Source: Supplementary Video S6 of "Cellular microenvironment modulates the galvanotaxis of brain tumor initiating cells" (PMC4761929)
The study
The authors use a microfabricated chip to apply a direct-current electric field to patient-derived human glioblastoma cells (brain tumor initiating cells), on a coated flat surface or inside a gel, and test whether and how the field affects their migration.

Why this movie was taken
It is the wider view of the 3D experiment. GBM612 cells (proneural glioblastoma subtype) are embedded in a gel of type I collagen and hyaluronic acid (1 mg/mL each) in a channel 250 µm high, and were left to spread for at least 36 h before filming. No drug is mentioned for this movie. Single greyscale transmitted-light panel, no fluorescent marker. Cells outside the focal plane can look blurred or ringed. Printed labels: 1 V/cm, cathode (-) at left, anode (+) at right, with the arrow pointing from anode to cathode. The clock runs from 00:00 to 12:00; it is labelled "MM:HH", most likely meaning hours:minutes, so about 12 h. Scale bar 100 µm.

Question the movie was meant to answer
How do these cells move and change shape in a 3D gel under an electric field, and is their movement related to the field axis in any way?

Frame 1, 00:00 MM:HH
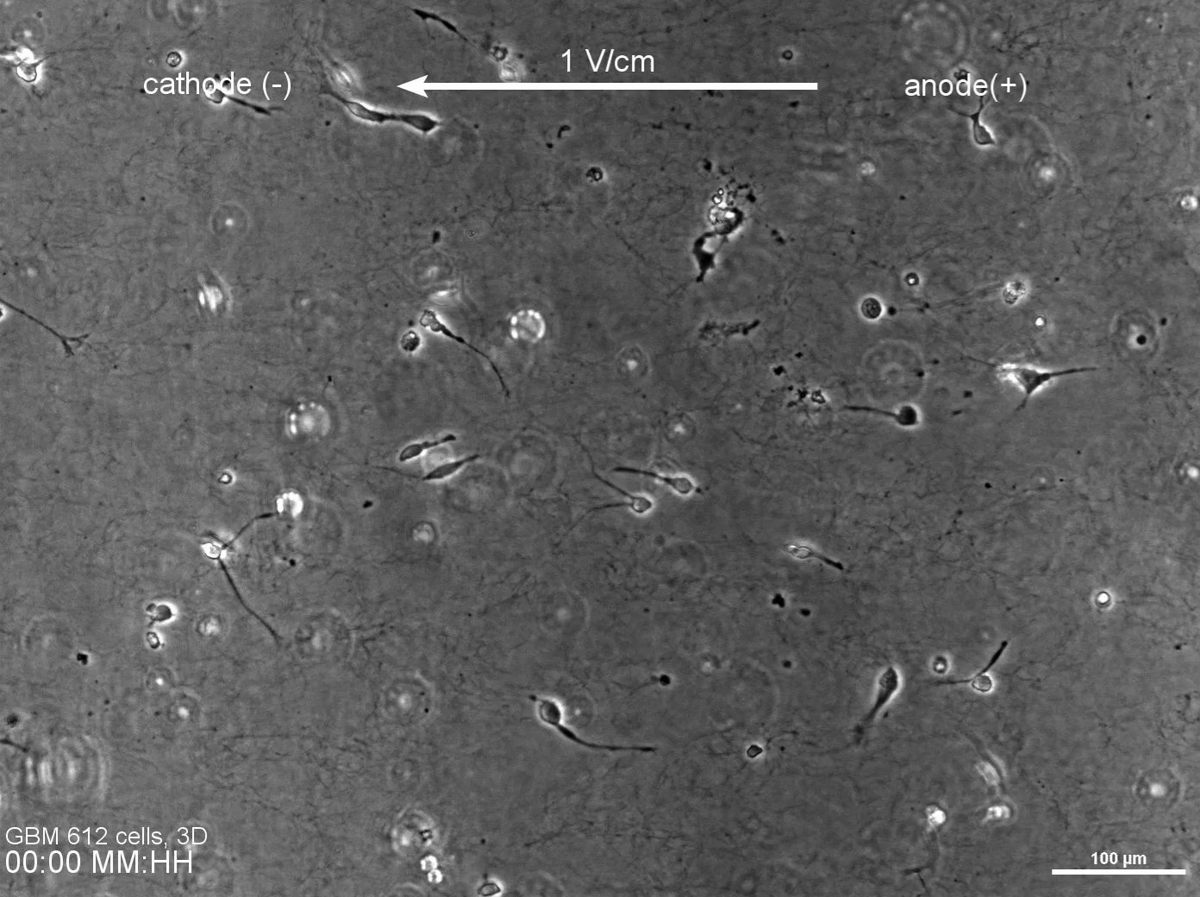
These are glioblastoma tumour-initiating cells embedded in a mesh of collagen fibres and hyaluronic acid, a rough stand-in for the matrix they invade in brain. To move here, a cell must thread between fibres rather than spread a flat lamella. In other 3D work, glioma cells push out an actin-driven leading process, grip collagen through integrins and hyaluronic acid through CD44, then use actomyosin contraction to squeeze the bulky nucleus forward. The experiment asks whether a 1 V/cm field biases that cycle. Such a field drops only about 1–2 mV across a cell body, so it probably acts by redistributing charged membrane proteins or altering ion fluxes at the cell's two ends; the preferred electrode varies with cell type.

At the start, the spread cells are already polarised: many have a compact soma and one or two thin processes, some approaching 100 µm, and a few branch. They share no polarity along the field, as some processes point toward the cathode, others toward the anode or obliquely. Several cells remain round, either not yet spread, dividing or dying; a still image cannot separate these. Nor can it show whether a given process is a leading or trailing one. Blurred, ringed cells lie at other depths, confirming a 3D population.

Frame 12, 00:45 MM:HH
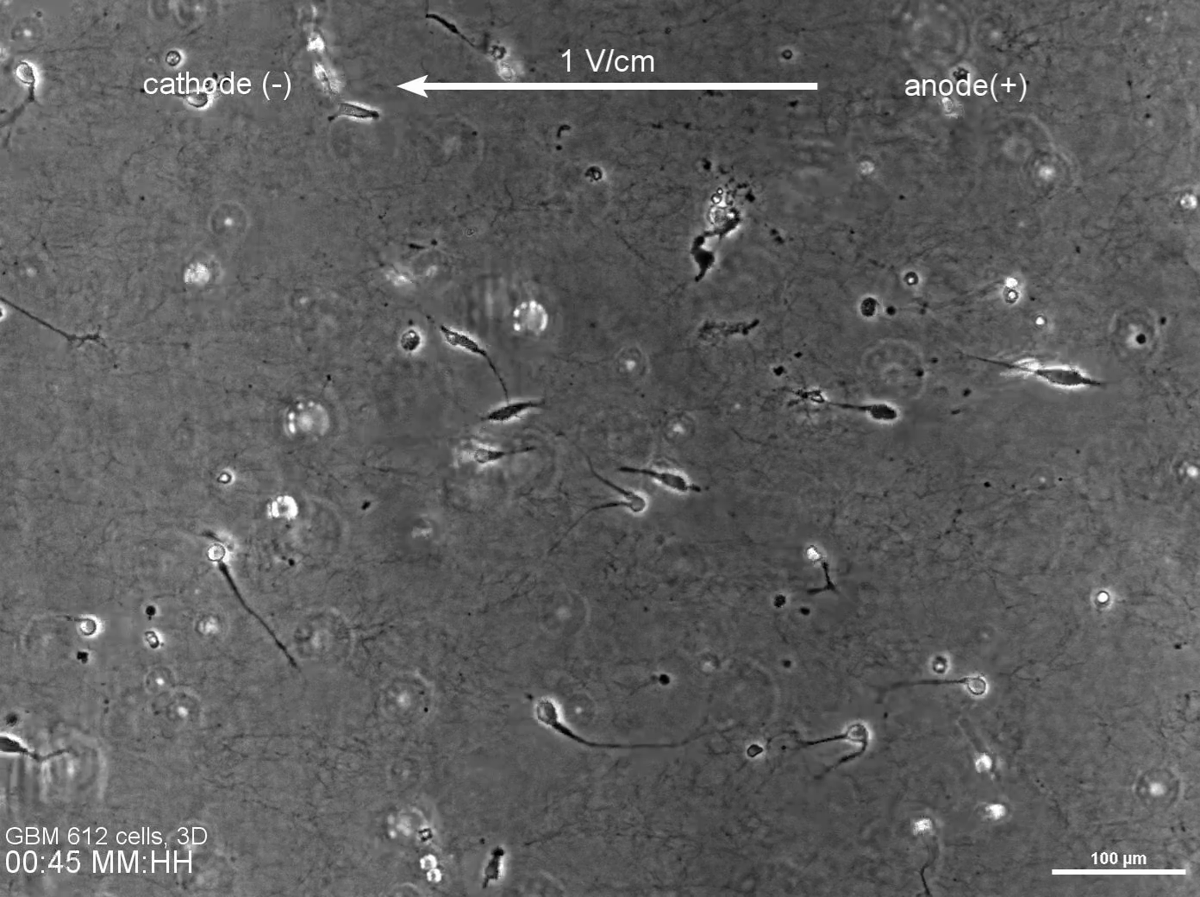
The cells are already migrating, but along their existing polarity rather than a shared field axis. The clearest example lies just cathodal of mid-field: its process tip stays put on the matrix, then in the last 10 minutes the soma advances about 25 µm into the process, toward the anode. This fits anchorage at the tip followed by actomyosin contraction pulling the nucleus forward, and identifies that process as the leading one. A neighbour travels about 70 µm anodeward in 45 minutes, while other somata shift 20–50 µm cathodeward.

Two forked cells resolve a competition between processes: each withdraws one branch and lengthens the other by roughly 25–40 µm while its soma stays in place. The surviving branch points cathodeward in one cell and obliquely anodeward in the other. Probably the branches compete for protrusive machinery, with adhesion or pore size influencing the winner. Any bias from the field is not yet evident, and repolarising could take longer than this.

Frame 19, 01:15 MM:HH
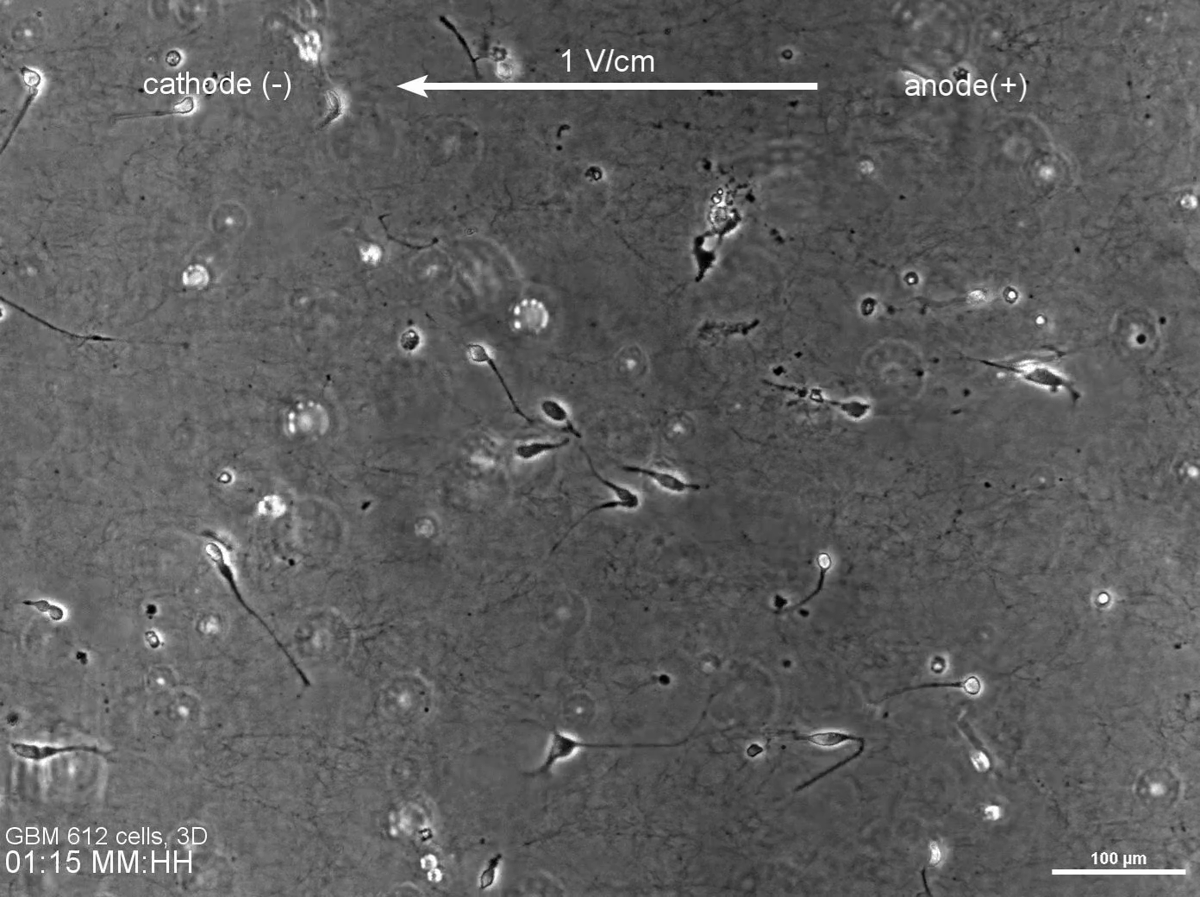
The cells continue to advance by cycles of tip extension and soma translocation, with each soma following its own process. Just cathodal of mid-field, one cell's tip and soma both move about 20 µm obliquely anodeward while its rear process is withdrawn, so protrusion and rear retraction are coupled here. Its two neighbours advance roughly 30–35 µm toward the anode; one first swings its leading process downward, and its soma then follows, showing that a cell can redirect without rounding up. Fibre guidance or contact between cells could steer that turn.

Low in the field, a long curved process straightens between its fixed tip and the displaced soma, suggesting tension, while a new cathodeward protrusion forms at the soma. Its neighbour's soma slides about 20 µm into one cathodal branch, yet the other branch keeps lengthening, so branch competition need not be settled before the soma moves.

Other cells move 20–30 µm cathodeward, including one right of mid-field. Opposing directions persist, so a common field response is still not evident.

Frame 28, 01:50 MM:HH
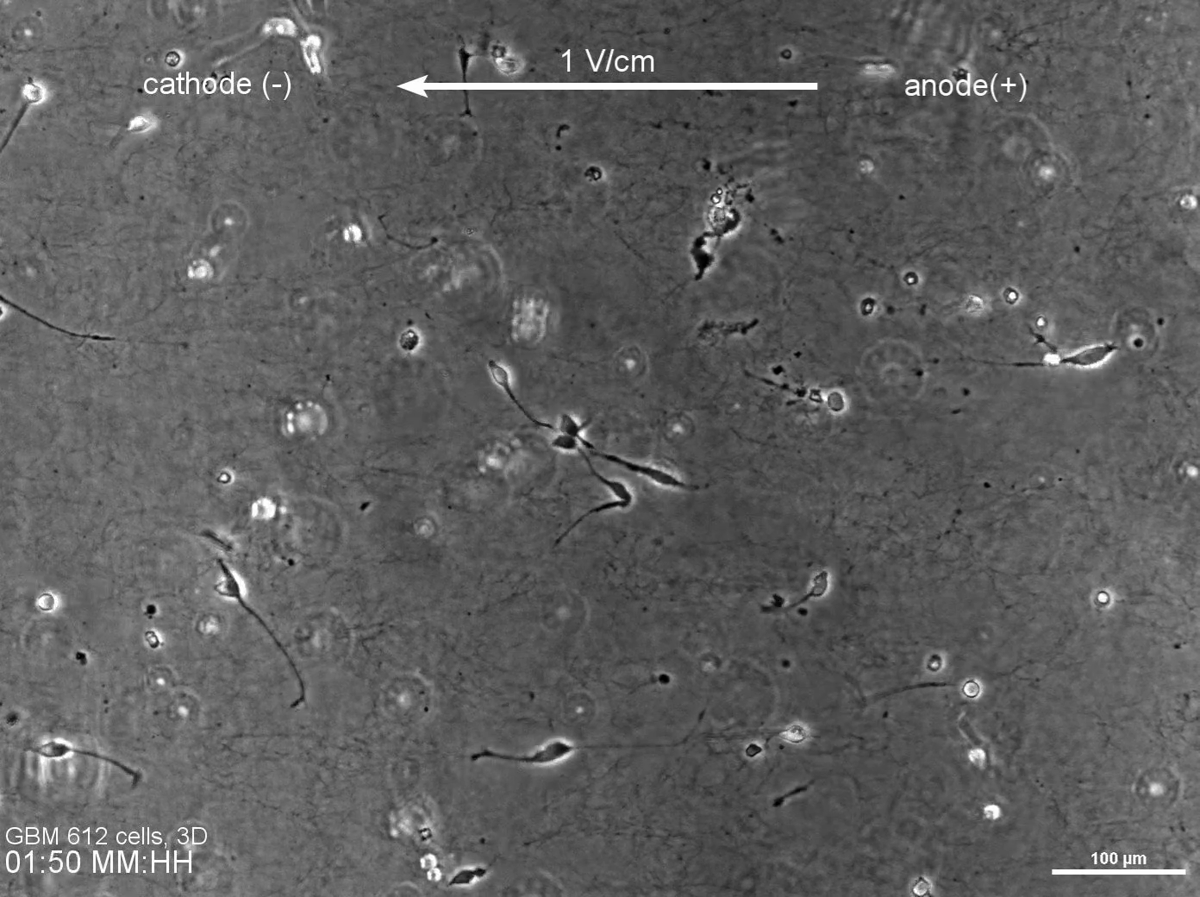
Individual cells now change polarity, and both of the clearest switches, low in the field, favour the cathode. One cell extends its new process about 55 µm cathodeward while its long anodal process thins to a strand; the soma has hardly moved, so protrusion precedes nuclear transport. In the forked neighbour, the soma slides another 25 µm or so cathodeward and the rival branch loses. Its inner part thins until it cannot be seen, and by 01:40 its outer part has gathered into a compact swelling; by 01:50 this swelling has slid about 25 µm back along the branch's own track. The cell is therefore probably reeling the branch in along a very thin tether, although a torn-off fragment is still possible.

Anodeward migration continues elsewhere: a cell near the anode advances about 35 µm, and one at the cathodal edge lengthens its anodal process. Just cathodal of mid-field, cells converge from several directions until somata and processes touch, suggesting guidance by contact or shared fibres. Two cathodal reversals do not yet make a field response.

Above them, a defocused round cell abruptly elongates and looks two-lobed by 01:40, possibly dividing; separate daughters would confirm this.

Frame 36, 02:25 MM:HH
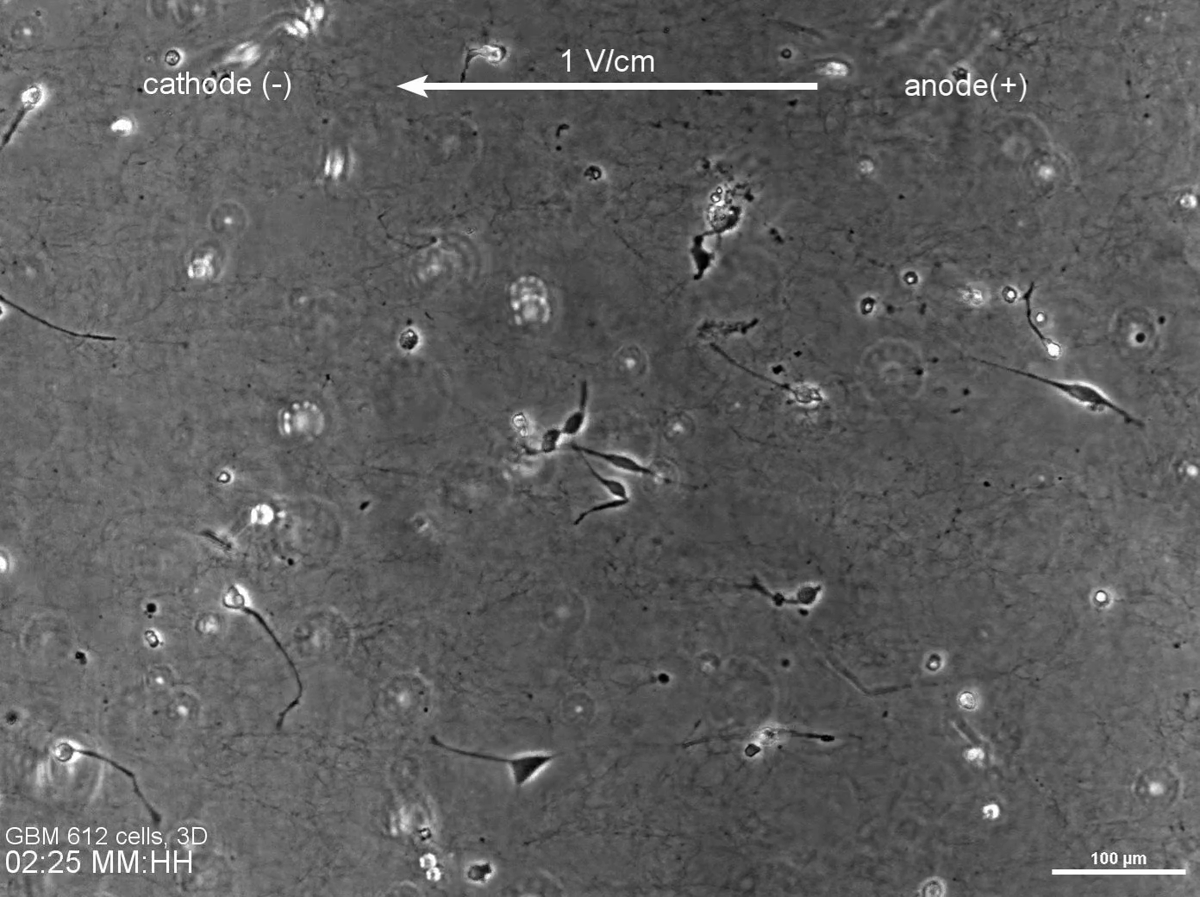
Nuclear transport now catches up with protrusion in the low-field cell that repolarised toward the cathode: its tip gains about 30 µm, its soma follows by about 20 µm, and its anodal strand disappears. The soma turns triangular, probably under pull from several adhesions. Right of mid-field, another cell advances its tip and soma together, about 25 µm cathodeward.

The field still does not dictate polarity everywhere. Two cells near the cathode extend processes obliquely anodeward, while the spindle near the anode becomes bipolar, growing an anodal process as its soma shifts about 25 µm across the field. In the central group, somata draw toward their contacts from opposite sides, and one rounds up after arriving, favouring local guidance.

The forked cell finishes withdrawing its losing branch. The swollen end travels about 90 µm back along the branch's old track, turns the same corner and rejoins the rear of the soma by 02:25. This favours a branch that stayed tethered by a thread too thin to resolve, so its material is recovered and not lost. The defocused two-lobed cell keeps two stacked lobes but no separate daughters, so division stays open.

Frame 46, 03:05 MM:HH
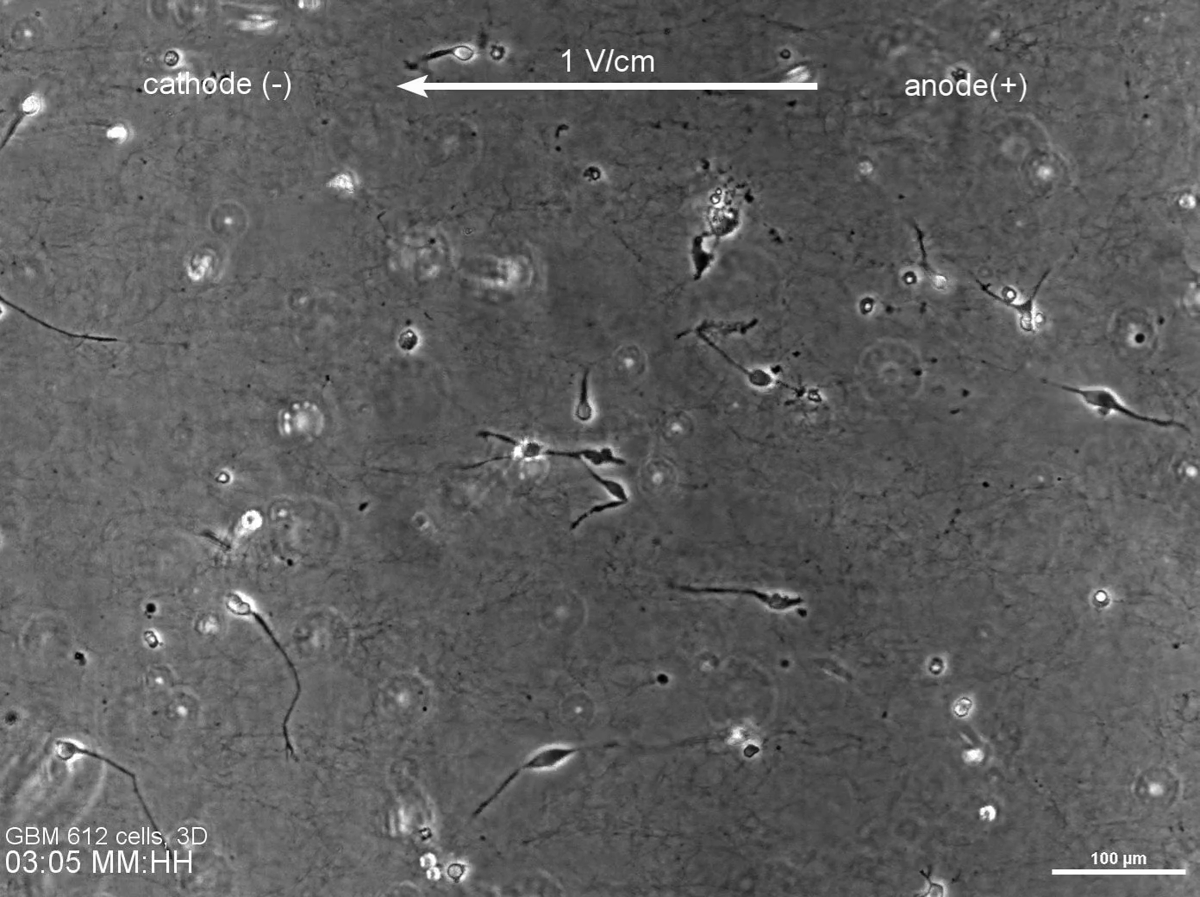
More cells now move toward the cathode, so a field bias becomes plausible, though no control is shown. Right of mid-field, one cell lengthens its cathodal process by about 60 µm and its soma follows by about 20 µm, the usual tip-first order. Under the arrowhead, another cell grows a new process cathodeward. Above mid-field, a soma slides about 35 µm obliquely cathodeward along its process.

Polarity remains unstable. The triangular low-field cell withdraws its cathodal process by 02:45, becomes spindle-shaped, drifts about 20 µm anodeward, then sends a new process obliquely cathodeward; its earlier switch was therefore not a lasting commitment. The spindle near the anode shortens its cathodal process and extends its anodal one by about 35 µm, opposing the trend.

In the central group, one soma separates and rounds, and two cathodal processes emerge from the overlapping cells, so contact does not hold these cells together. Which process belongs to which cell is not yet clear. The two-lobed cell shifts and tapers cathodeward; out of focus, it could be one body or two that overlap, so division is still undecided.

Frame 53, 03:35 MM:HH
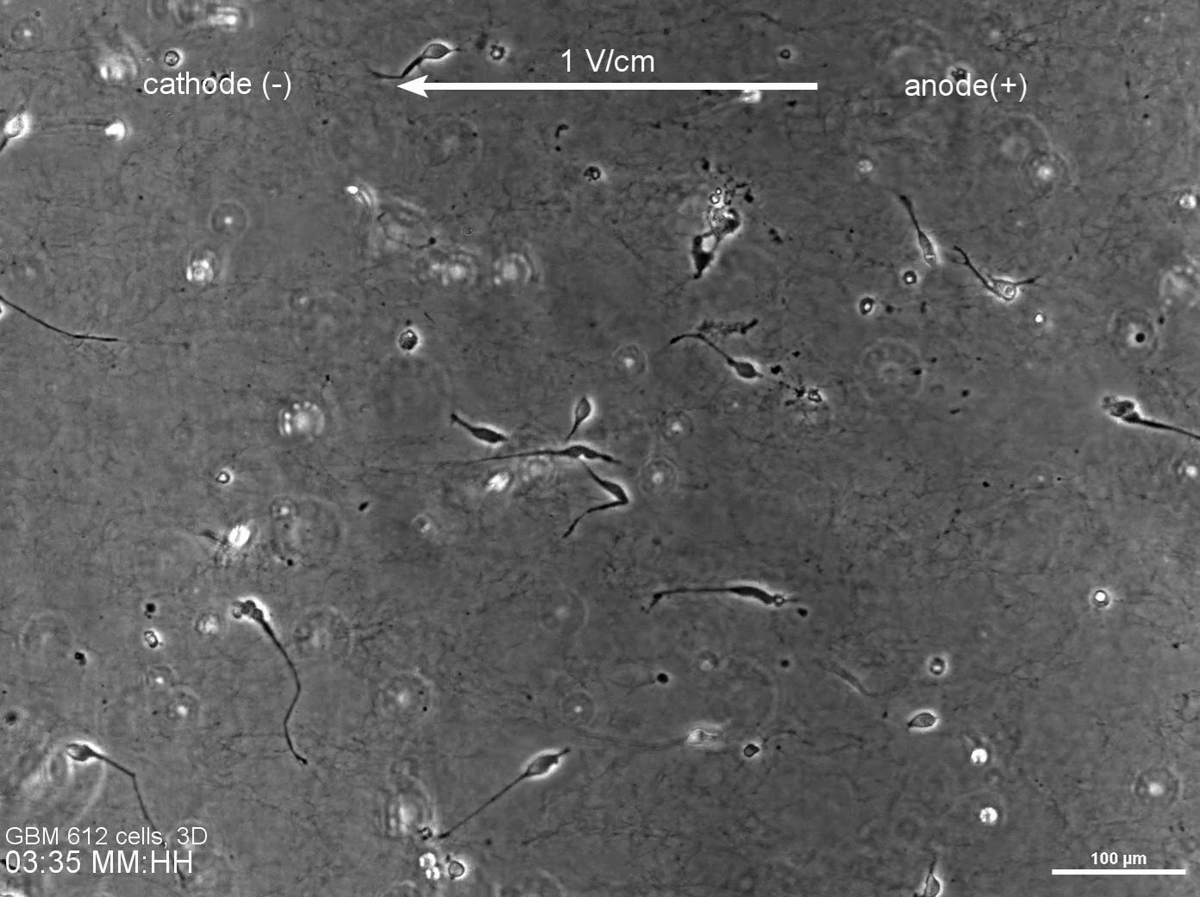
The cathodal trend strengthens in this view: several cells run the tip-then-soma cycle toward the cathode. The cell under the arrowhead gains about 25 µm at its tip and 20 µm at its soma. Right of mid-field, the soma follows its earlier protrusion by another 25–30 µm. The low-field cell lengthens its cathodal process by about 30 µm while its anodal one retracts, and a round cell on the anodal side elongates and moves about 30 µm cathodeward. Opposition persists: the spindle near the anode withdraws its cathodal process and moves anodeward, and two cells near the cathode creep anodeward.

One cell above the central group retracts its upward process, briefly rounds, then protrudes from the opposite side, so polarity can be rebuilt within about 30 minutes.

The central group now sheds cells toward the cathode. One leaves behind a cathodal process, while the longer process stays with its horizontal neighbour. The cell that entered the group anodeward and rounded there also leaves, about 30 µm obliquely cathodeward, reversing its earlier heading. The two-lobed body parts into two defocused bodies about 45 µm apart, which supports a division after the elongation at 01:40, though two overlapping cells could look the same.

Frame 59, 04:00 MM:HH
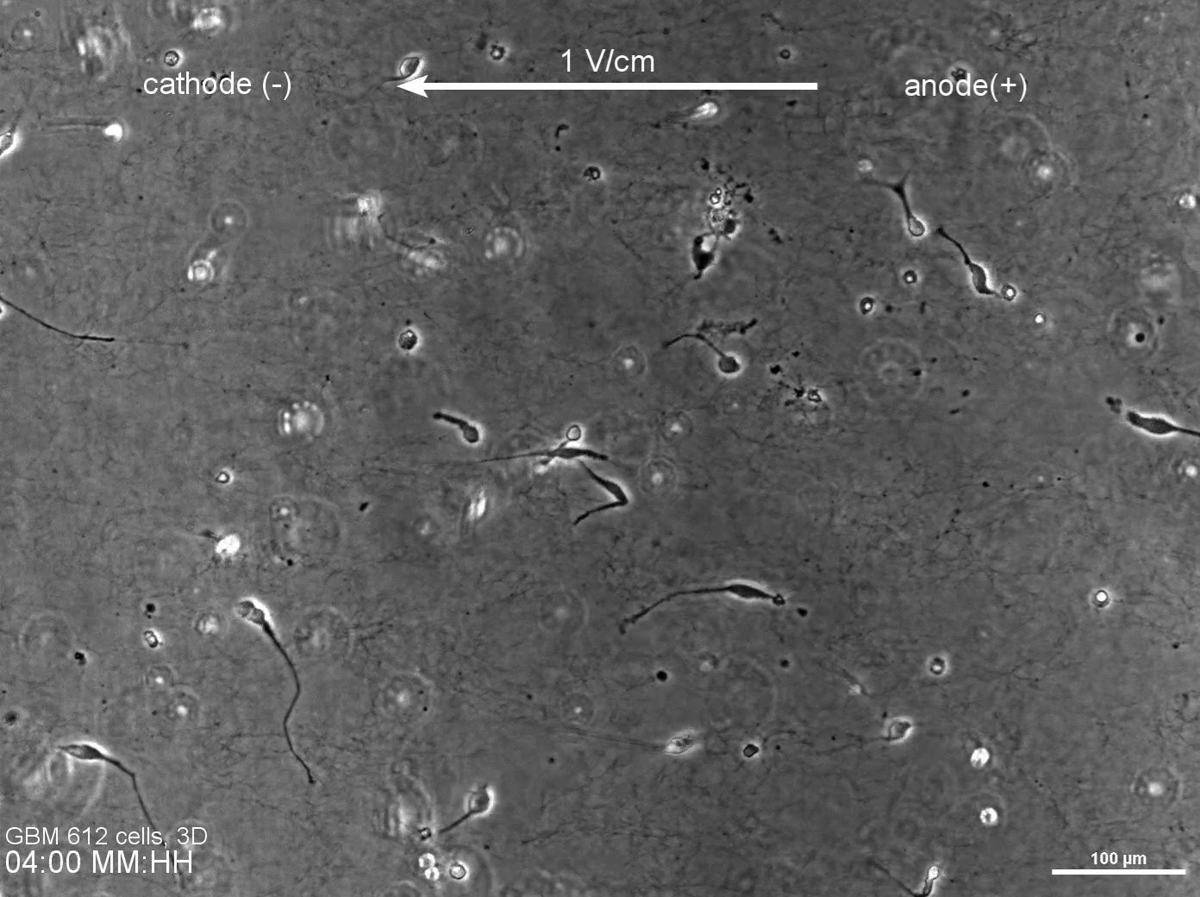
The cathodal trend now shows in soma transport as well as protrusion. Low in the field, one soma slides about 55 µm obliquely cathodeward while its process tip stays fixed, so the process shortens: the anchorage-then-nuclear-pull step, probably actomyosin-driven. Right of mid-field, a soma advances about 15 µm and rounds as its rear tapers away. The low-field spindle is in the other phase, extending its cathodal tip about 30 µm with little soma movement, so the cells cycle out of step.

Near the anode, one cell loses its anodal process and moves up its obliquely cathodal one, sliding clear of a small round body that has sat at that spot since early in the movie and is not part of it. Its upper neighbour follows a similar heading and forks at its tip. The cell nearest the anode still moves about 25 µm anodeward, so the response remains heterogeneous.

The central stalked cell rounds and draws down its stalk toward the horizontal cell. The two defocused bodies separate further, compatible with daughters or independent cells.

